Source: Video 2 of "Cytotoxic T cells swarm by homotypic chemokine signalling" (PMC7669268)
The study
The authors embed dense masses of tumour cells and collagen (tumouroids) in a 3D collagen matrix containing dispersed primary mouse cytotoxic T lymphocytes (CTLs), and film how the CTL population moves over time.

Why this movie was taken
It compares three tumouroid conditions in whole wells (6.5 mm diameter). OT1 CTLs (green), whose receptor recognises the SIINFEKL peptide, lie in the matrix around a central tumouroid of EL4 mouse lymphoma cells (magenta). Left: non-cognate, EL4 without the peptide. Centre: cognate, EL4 pulsed with SIINFEKL. Right: cognate, with additional tumour-reactive CTLs (red) embedded in the tumouroid beforehand. Colours mark cell populations; they do not report signalling or cell death. Tiled confocal imaging with a 10x objective, one image every 5-6 min according to the methods, for about 16 h. Each panel has its own clock (h:min:s), and the right panel ends slightly earlier, at 15:32:29. Scale bar 500 µm.

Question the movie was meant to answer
How does the distribution of the green CTLs relative to the tumouroid change over time, if at all, and does it differ between the three conditions?

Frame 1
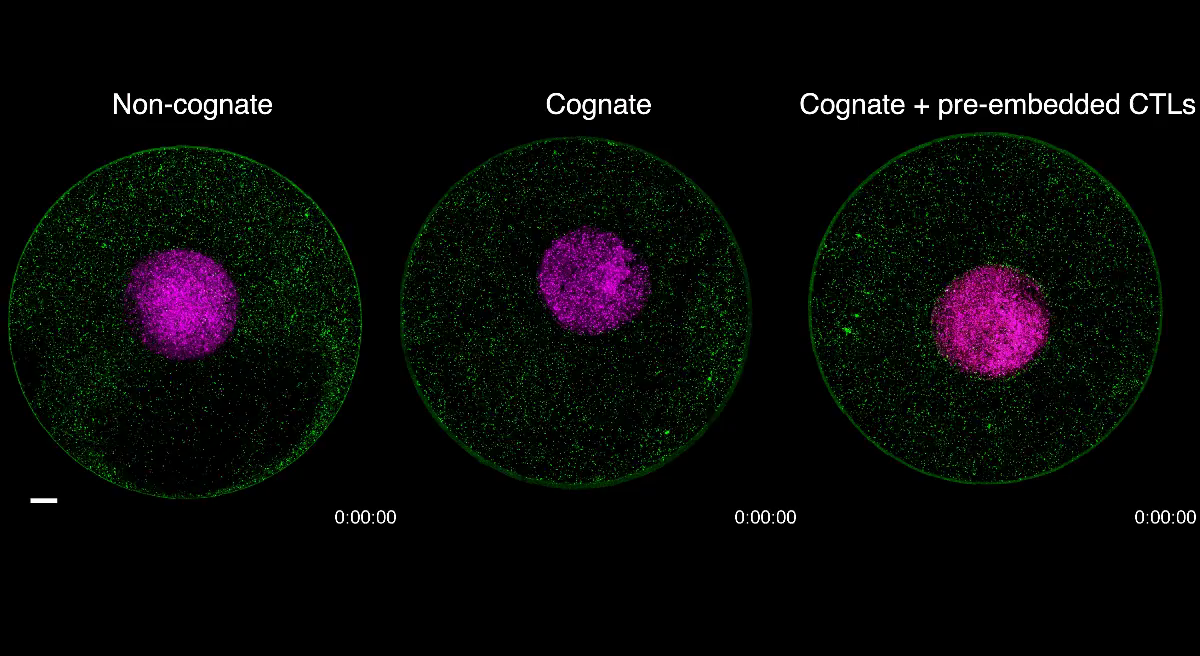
Each well holds a CTL search problem: OT1 cells dispersed in collagen surround a lymphoma mass about 2 mm across, so most must cross hundreds of micrometres to over a millimetre to reach it. In collagen, T cells typically crawl in an amoeboid way at several micrometres per minute, squeezing between fibres. The OT1 receptor recognises SIINFEKL presented on the MHC class I molecule H-2Kb, and that contact can make a CTL stop, kill and secrete cytokines and chemokines such as CCL3 and CCL4.

The three wells separate possible routes to accumulation. EL4 cells without peptide test antigen-independent attraction or chance arrival. Pulsed EL4 cells add recognition, which could retain CTLs that arrive by chance or make them recruit others. Pre-embedded CTLs supply tumour-reactive cells that can engage from the start, probably giving any recruitment signal a head start.

For now, the matrix CTLs are scattered as seeded, with no dense collar around any tumouroid. The pre-embedded population is already intermixed with tumour cells in the third well, whose margin also carries a faint, broken line of OT1 signal that the other two lack; cells may have been caught there before filming began, or settled there when the gel was cast. Seeding is uneven, notably in the non-cognate well, where one side of the tumouroid has few visible CTLs, perhaps partly because the gel lies out of focus there. Each well is therefore best judged against its own starting pattern.

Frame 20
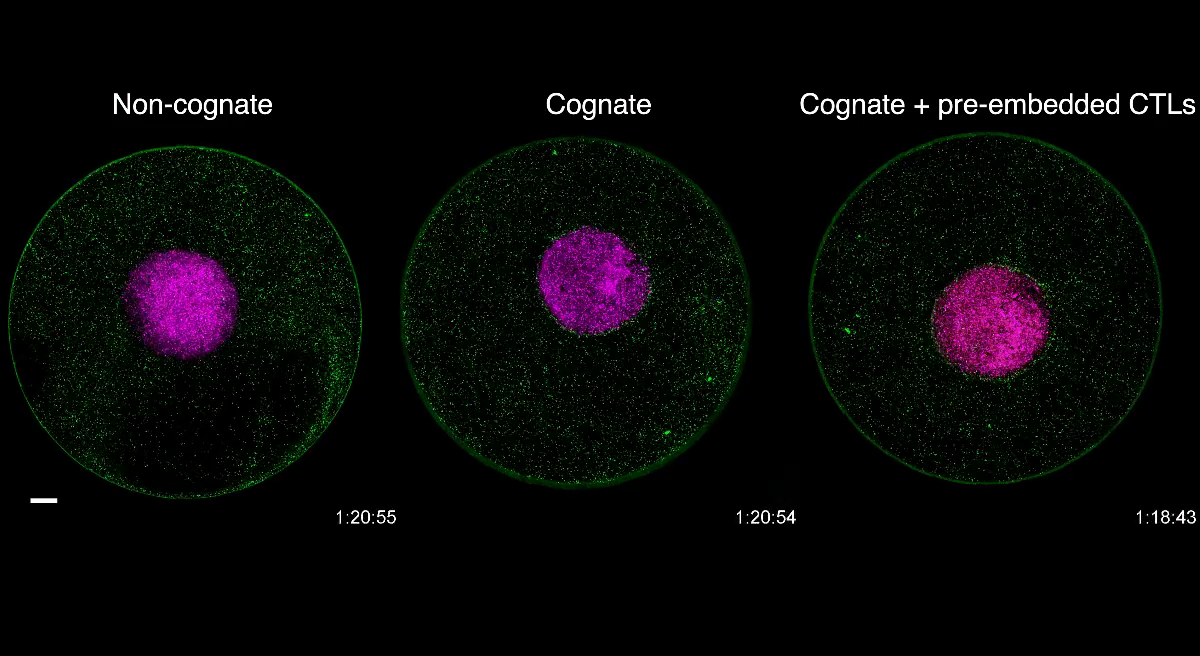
CTLs are beginning to collect at the border of the cognate tumouroid, where a thin, broken line of OT1 cells appears within the first 25-45 minutes and keeps filling in. The non-cognate border gains no comparable rim. The pre-embedded tumouroid keeps the faint rim it started with and adds almost nothing to it, so in this first 80 minutes the gain belongs to the cognate well. Elsewhere the CTLs remain scattered.

So early and so narrow a rim fits nearby cells crawling into the tumour by chance, then being held there by SIINFEKL recognition. Randomly turning T cells would probably cover only about a hundred micrometres in this time, so long-range recruitment is not needed to explain it, though a local chemokine gradient could already contribute. The pre-embedded CTLs give no lead in rim growth yet; their tumour may have gathered its first OT1 cells before filming.

The matrix CTL signal falls by roughly a tenth in the non-cognate well and a quarter in the pre-embedded one but holds steady in the cognate well. With no matching gain at the pre-embedded tumour, bleaching or settling focus explains the loss better than migration.

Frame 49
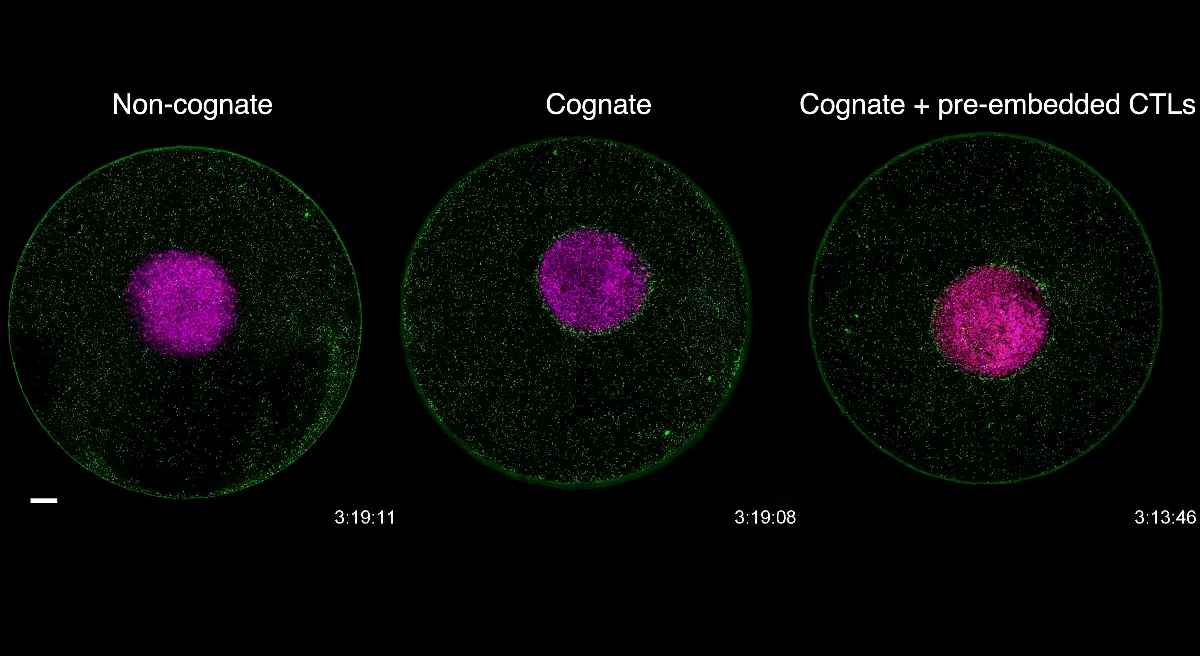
CTLs keep building up at the two antigen-bearing tumouroids. In the cognate well, the broken rim becomes a more continuous band of OT1 cells hugging the margin. With pre-embedded CTLs, the rim now starts to strengthen too, and a looser patch of CTL signal builds steadily in the matrix on one side, clear by about 2:15 and reaching several hundred micrometres beyond the tumour edge. The non-cognate tumouroid still has no rim after more than three hours, so chance arrival and any antigen-independent attraction are not enough to accumulate CTLs visibly over this period.

Retention of arriving cells can explain a rim at the contact surface, but not readily a patch outside it. The patch may be the first hint that engaged CTLs are recruiting others, probably through secreted chemokines. In this well the matrix near the tumour has gained CTL signal while matrix beyond about 900 µm has lost roughly a quarter since the start, so the near-to-far balance has tipped toward the tumour, which it has hardly done in the other wells. Redistribution toward the tumour would do this. But the distant loss came early and on all sides, and the near gain is one-sided, so bleaching, focus and uneven seeding could produce part of it.

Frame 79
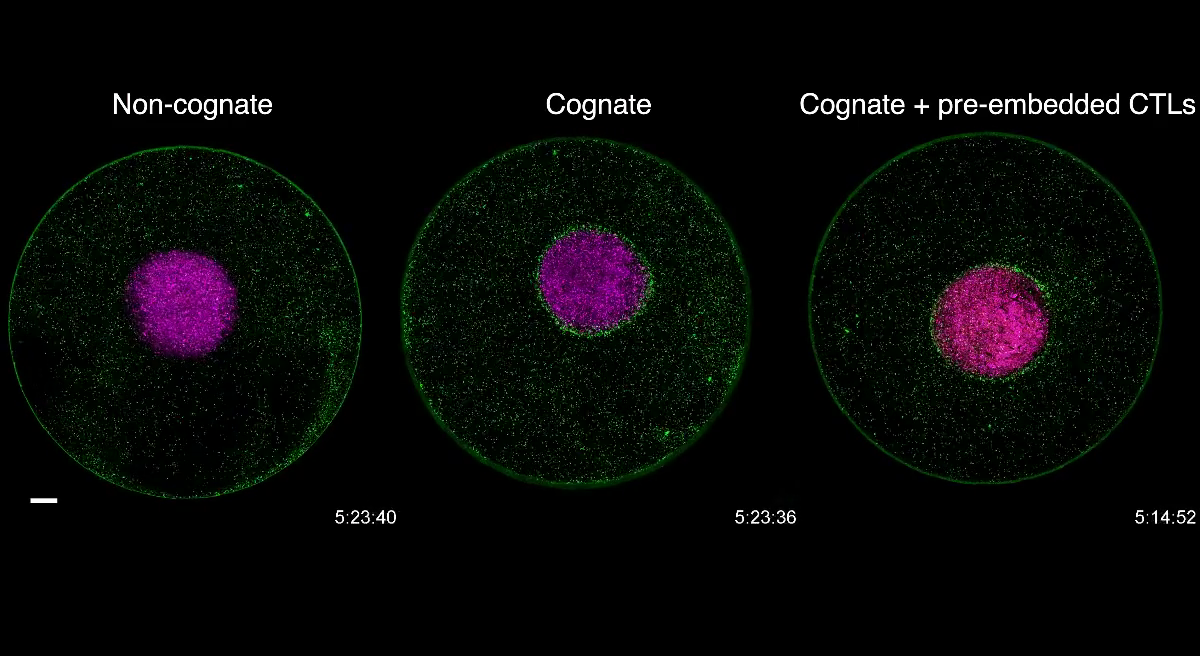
OT1 cells continue to accumulate at both antigen-bearing tumouroids, gradually rather than in a burst. In the cognate well, the rim closes into an almost complete collar, now about 130 µm deep. Its outer border stays within about 50 µm of the original tumour edge while its inner border has started to move in, so the collar thickens mainly into the tumour. The non-cognate tumouroid remains without a collar after more than five hours, strengthening the case that accumulation depends on antigen.

The pre-embedded well behaves differently. Its rim brightens, still strongest on the side facing the loose CTL patch, and OT1 signal also begins to rise throughout the tumour interior, by about 40% over its starting level, while the cognate core gains none. OT1 cells are therefore probably entering a tumour that already holds reactive CTLs, either through its margin or from above and below this optical plane.

Recognition probably holds CTLs at the cognate tumour surface, and inward thickening fits capture followed by slow entry, without needing recruitment. The patch beside the pre-embedded tumour strengthens slightly but stays on one side, so it remains weak evidence for attraction.

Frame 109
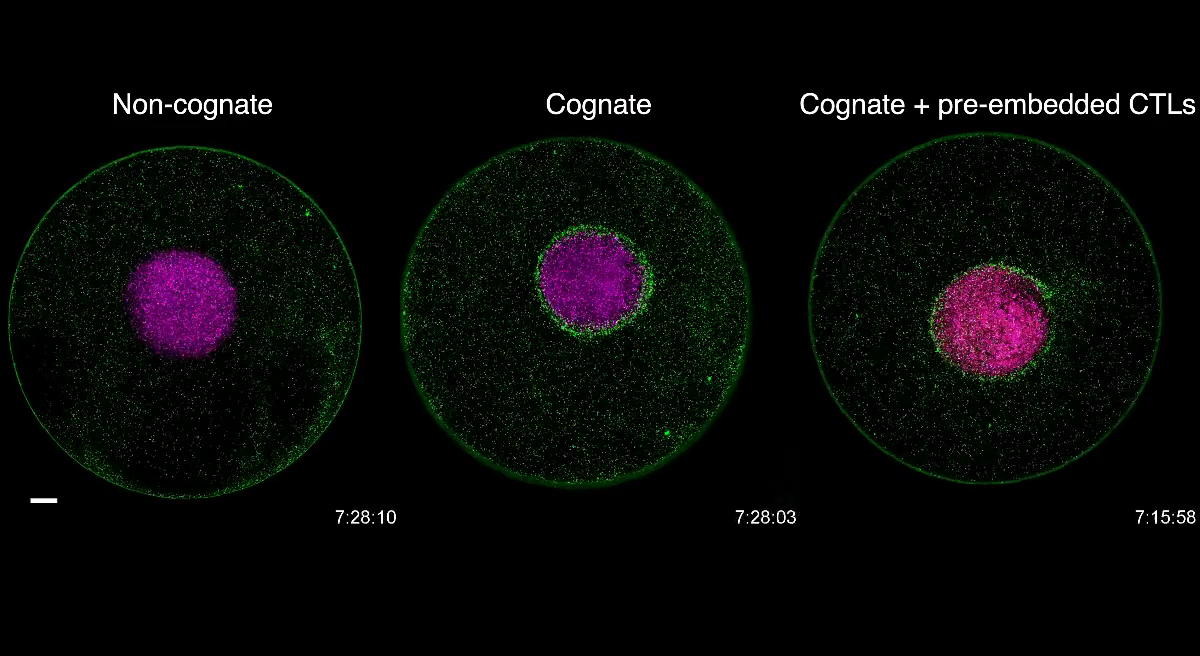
OT1 cells keep packing into both antigen-bearing tumouroids. In the cognate well, the collar now surrounds the tumour almost completely and is roughly 170 µm deep, many cell diameters, but about two thirds of that depth lies inside the original tumour edge and its outer border has not advanced. Most of its CTLs are therefore among or next to EL4 cells, where SIINFEKL contact could hold them directly, and the collar's depth is no argument for recruitment. EL4 signal in this outer layer has fallen relative to the core, as killing or displacement of tumour cells would produce, though dense CTLs could also mask it.

With pre-embedded CTLs, the rim also brightens and becomes more continuous, still densest beside the loose patch, which persists. OT1 signal keeps climbing right through the tumour interior, at similar pace in its middle and outer parts and with no front advancing inward. Counting rim and interior together, this tumour is gaining OT1 signal about as fast as the cognate one. The resident CTLs change where the newcomers sit: spread through the mass instead of stacked at its edge.

The non-cognate tumouroid stays bare after seven and a half hours despite CTLs nearby. The cognate matrix shows no emptying with distance from the tumour.

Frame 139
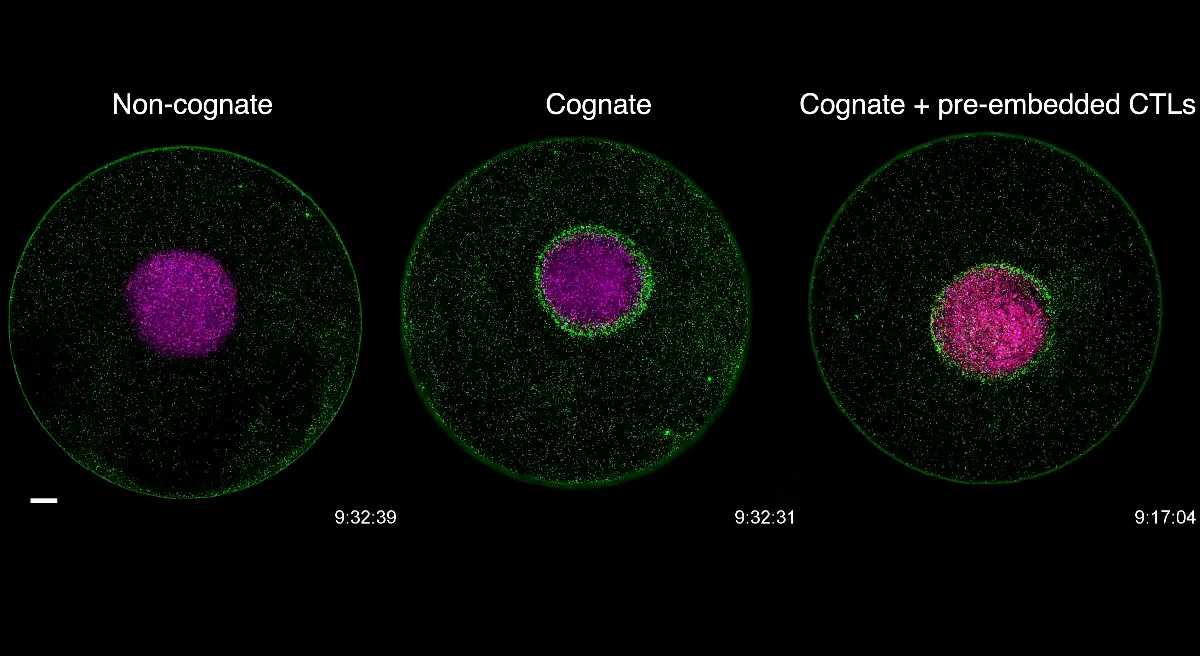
The two antigen-bearing tumouroids go on gaining CTLs at much the same pace as in the previous two hours. In the cognate well, OT1 cells pack the collar more densely and push its inner border about 20 µm further into the tumour, while the outer border stays put. Supply from the matrix therefore still keeps up, and neither exhaustion of nearby motile cells nor a full margin has yet slowed entry. No dense CTL front is visible in the core.

With pre-embedded CTLs, the rim becomes more even along its margin, and OT1 signal in the tumour interior has nearly doubled since the start, strongest away from the patch. The loose patch does not fade: it holds its strength and extends further along the same side, while matrix beyond it stays sparse. A standing patch of CTLs around a tumour that is steadily filling fits continued attraction, but local seeding and focus could also keep it one-sided.

The non-cognate tumouroid remains bare after nine and a half hours, although CTLs lie close to it. Its tumour signal has dimmed by about a third, more than in the cognate well, so dimming alone cannot be read as killing.

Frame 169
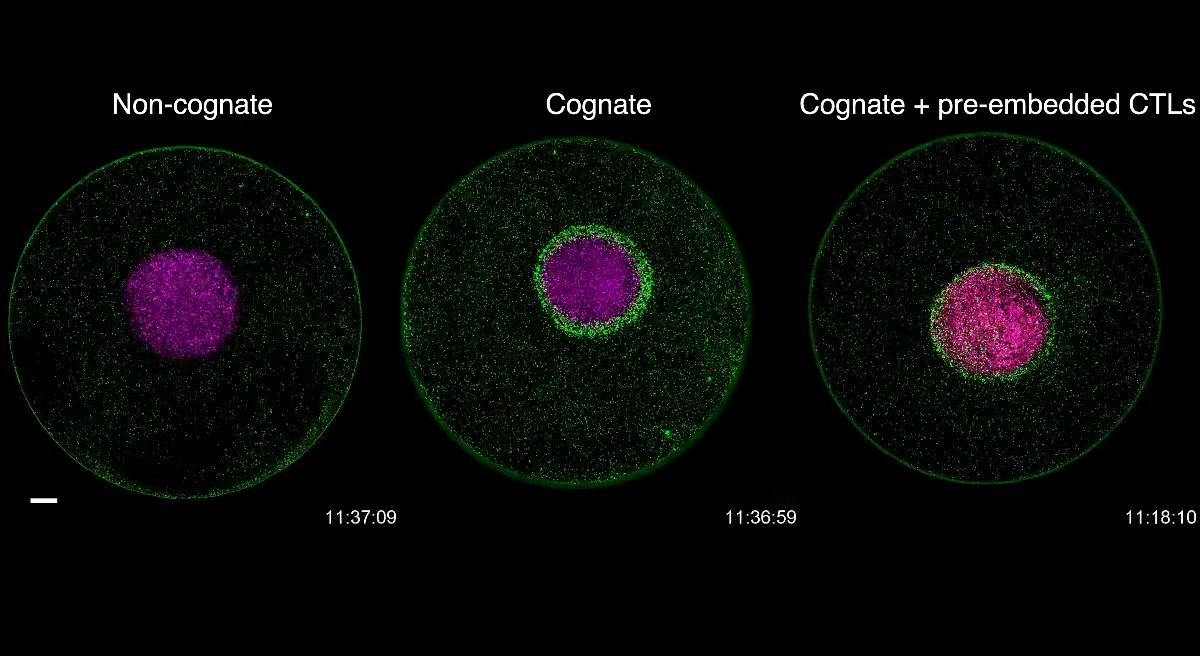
OT1 cells keep packing into the cognate collar at an undiminished rate. The band becomes denser and more continuous, gradually and without a burst, while its outer boundary hardly moves. Its inner border has advanced about 35 µm in two hours, and where tumour and CTL signals were intermixed, CTL signal now dominates.

CTLs are therefore probably working into the tumour's outer layer, with recognition slowing their passage deeper. Killing of peripheral EL4 cells could open that space, but displacement of tumour cells or a shift in focus could also narrow the tumour signal. No dense CTL front reaches the core.

With pre-embedded CTLs, the rim gains more slowly than the cognate collar and stays thinner, but OT1 signal keeps rising through the whole tumour, including its centre, where bright OT1 spots are now common. Infiltration, not rim thickness, is the main change there. The loose patch stays as strong as before and now lies along a broader stretch of the same side, while matrix on the opposite side thins. The non-cognate tumouroid neither shrinks nor gains a collar after more than eleven hours, though CTL and tumour signals there both fade. Continued growth of the cognate collar shows ongoing supply from the matrix, but directed recruitment remains unproven.

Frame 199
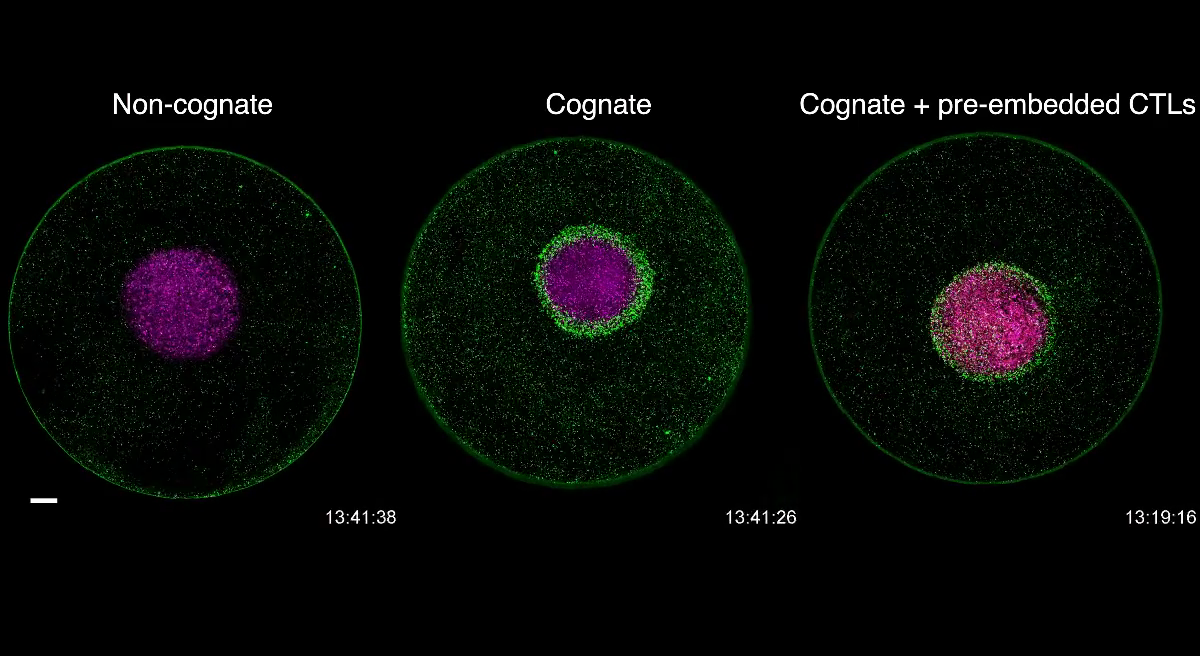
OT1 cells in the cognate well are still pushing the collar inward by about 15 µm per hour, although the total CTL signal at the tumour now grows at only about half its earlier rate. The outer boundary barely moves, while CTL signal takes over more of the outer tumour layer and the tumour-dominated core narrows. This gradual change supports slow entry through the margin, with CTLs probably delayed by repeated SIINFEKL engagements. Killing or displacement of peripheral EL4 cells could both contribute, and the core remains free of a dense CTL front. The slower gain could mean fewer arrivals or more departures; cells already packed in place may also be moving inward without replacement.

With pre-embedded CTLs, the rim stays thin and accumulation slows too, but OT1 signal still rises modestly throughout the tumour, most on the side away from the loose patch. A pure focus shift is unlikely to explain this, because EL4 and pre-embedded CTL signals stay nearly constant meanwhile.

The non-cognate tumouroid keeps its size and gains no rim. CTL signal in its matrix has dropped to about half the starting level, near and far alike, so bleaching, focus or cell loss is at work there instead of movement toward the tumour.

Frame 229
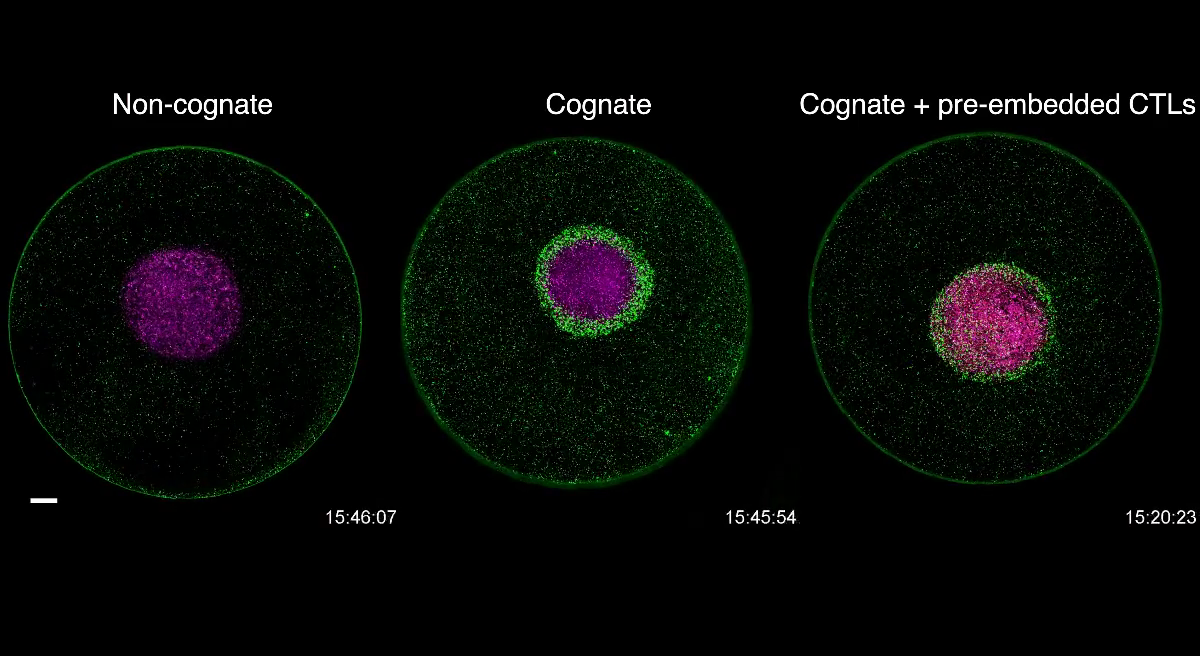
OT1 cells in the cognate well keep working inward. The collar holds its outer boundary, but its inner border advances roughly another 25 µm, nearly as fast as before, and CTL signal thickens in the outer tumour layer while it levels off at the original edge. The population is therefore shifting deeper as well as still growing slowly, so the distribution has not reached a steady state. The core still has no dense CTL front, and repeated SIINFEKL engagement is probably what slows the cells near the periphery. The matrix just beside the collar looks somewhat sparse, as local capture would produce, but CTL signal also falls a little farther out, so seeding or focus could explain it.

With pre-embedded CTLs, the thin rim is level and OT1 signal inside the tumour creeps up only slightly, so this well is closer to a plateau. Its OT1 cells lie throughout the mass as well as at the margin, so collar thickness badly underestimates how many have come in.

The non-cognate tumouroid remains bare after nearly 16 hours. Across the movie, accumulation follows antigen, and penetration into the tumour follows the presence of resident CTLs. Without tracks showing directed movement, recruitment cannot be separated from random arrival followed by retention and entry.

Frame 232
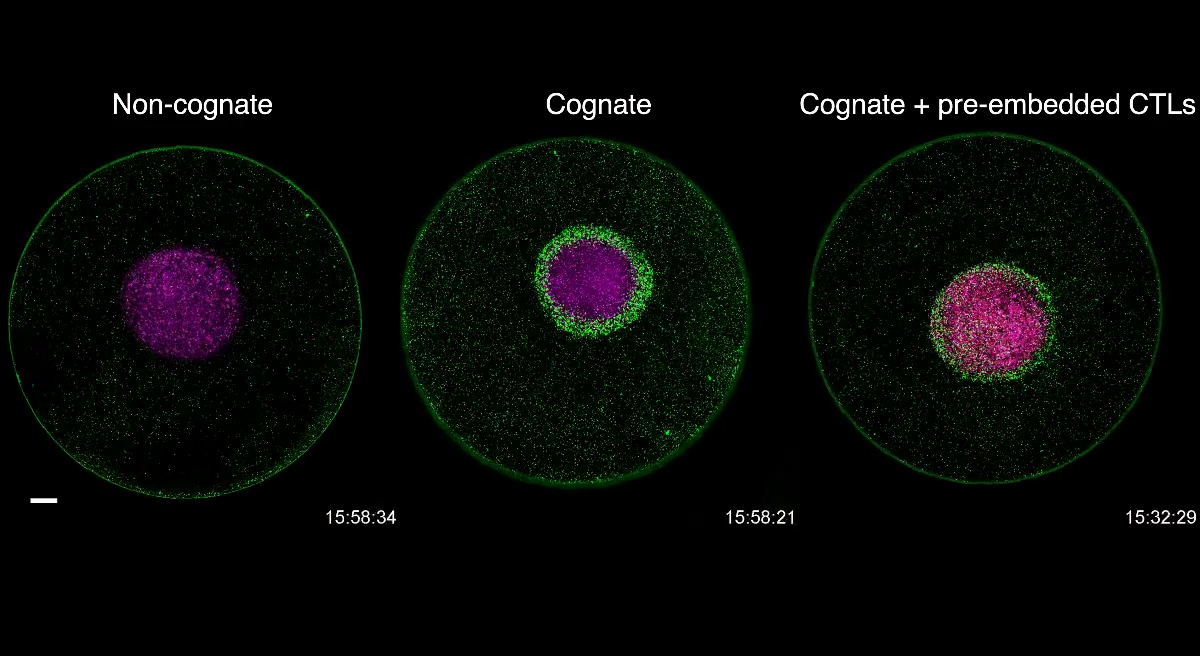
None of the three populations redistributes visibly over these last 12 minutes. The cognate collar keeps both its borders, at roughly 200-300 µm deep, and the core still has no dense CTL front. Individual OT1 cells could crawl tens of micrometres in this time, so the stable outline means that they are held in place or that arrivals and departures nearly balance; frames 6 minutes apart cannot separate these at this magnification.

The pre-embedded well ends with a thinner rim but with OT1 signal all through the tumour, centre included, where the cognate core has almost none. Its clock runs only about 26 minutes behind, too little to explain that contrast. Resident CTLs may have killed or loosened tumour cells and so opened paths inward, depleted peptide-bearing targets that would otherwise stall newcomers at the edge, or drawn them in with chemokines; preparation of the tumouroid and focus also differ between wells.

The non-cognate tumouroid ends without a collar, though its CTL signal has faded to about 40% of the start, so its late frames are a weaker test than its early ones. OT1 accumulation therefore depends on antigen in these wells, while the contribution of directed recruitment, beyond retention and entry, would need cell tracks or chemokine blockade to establish.

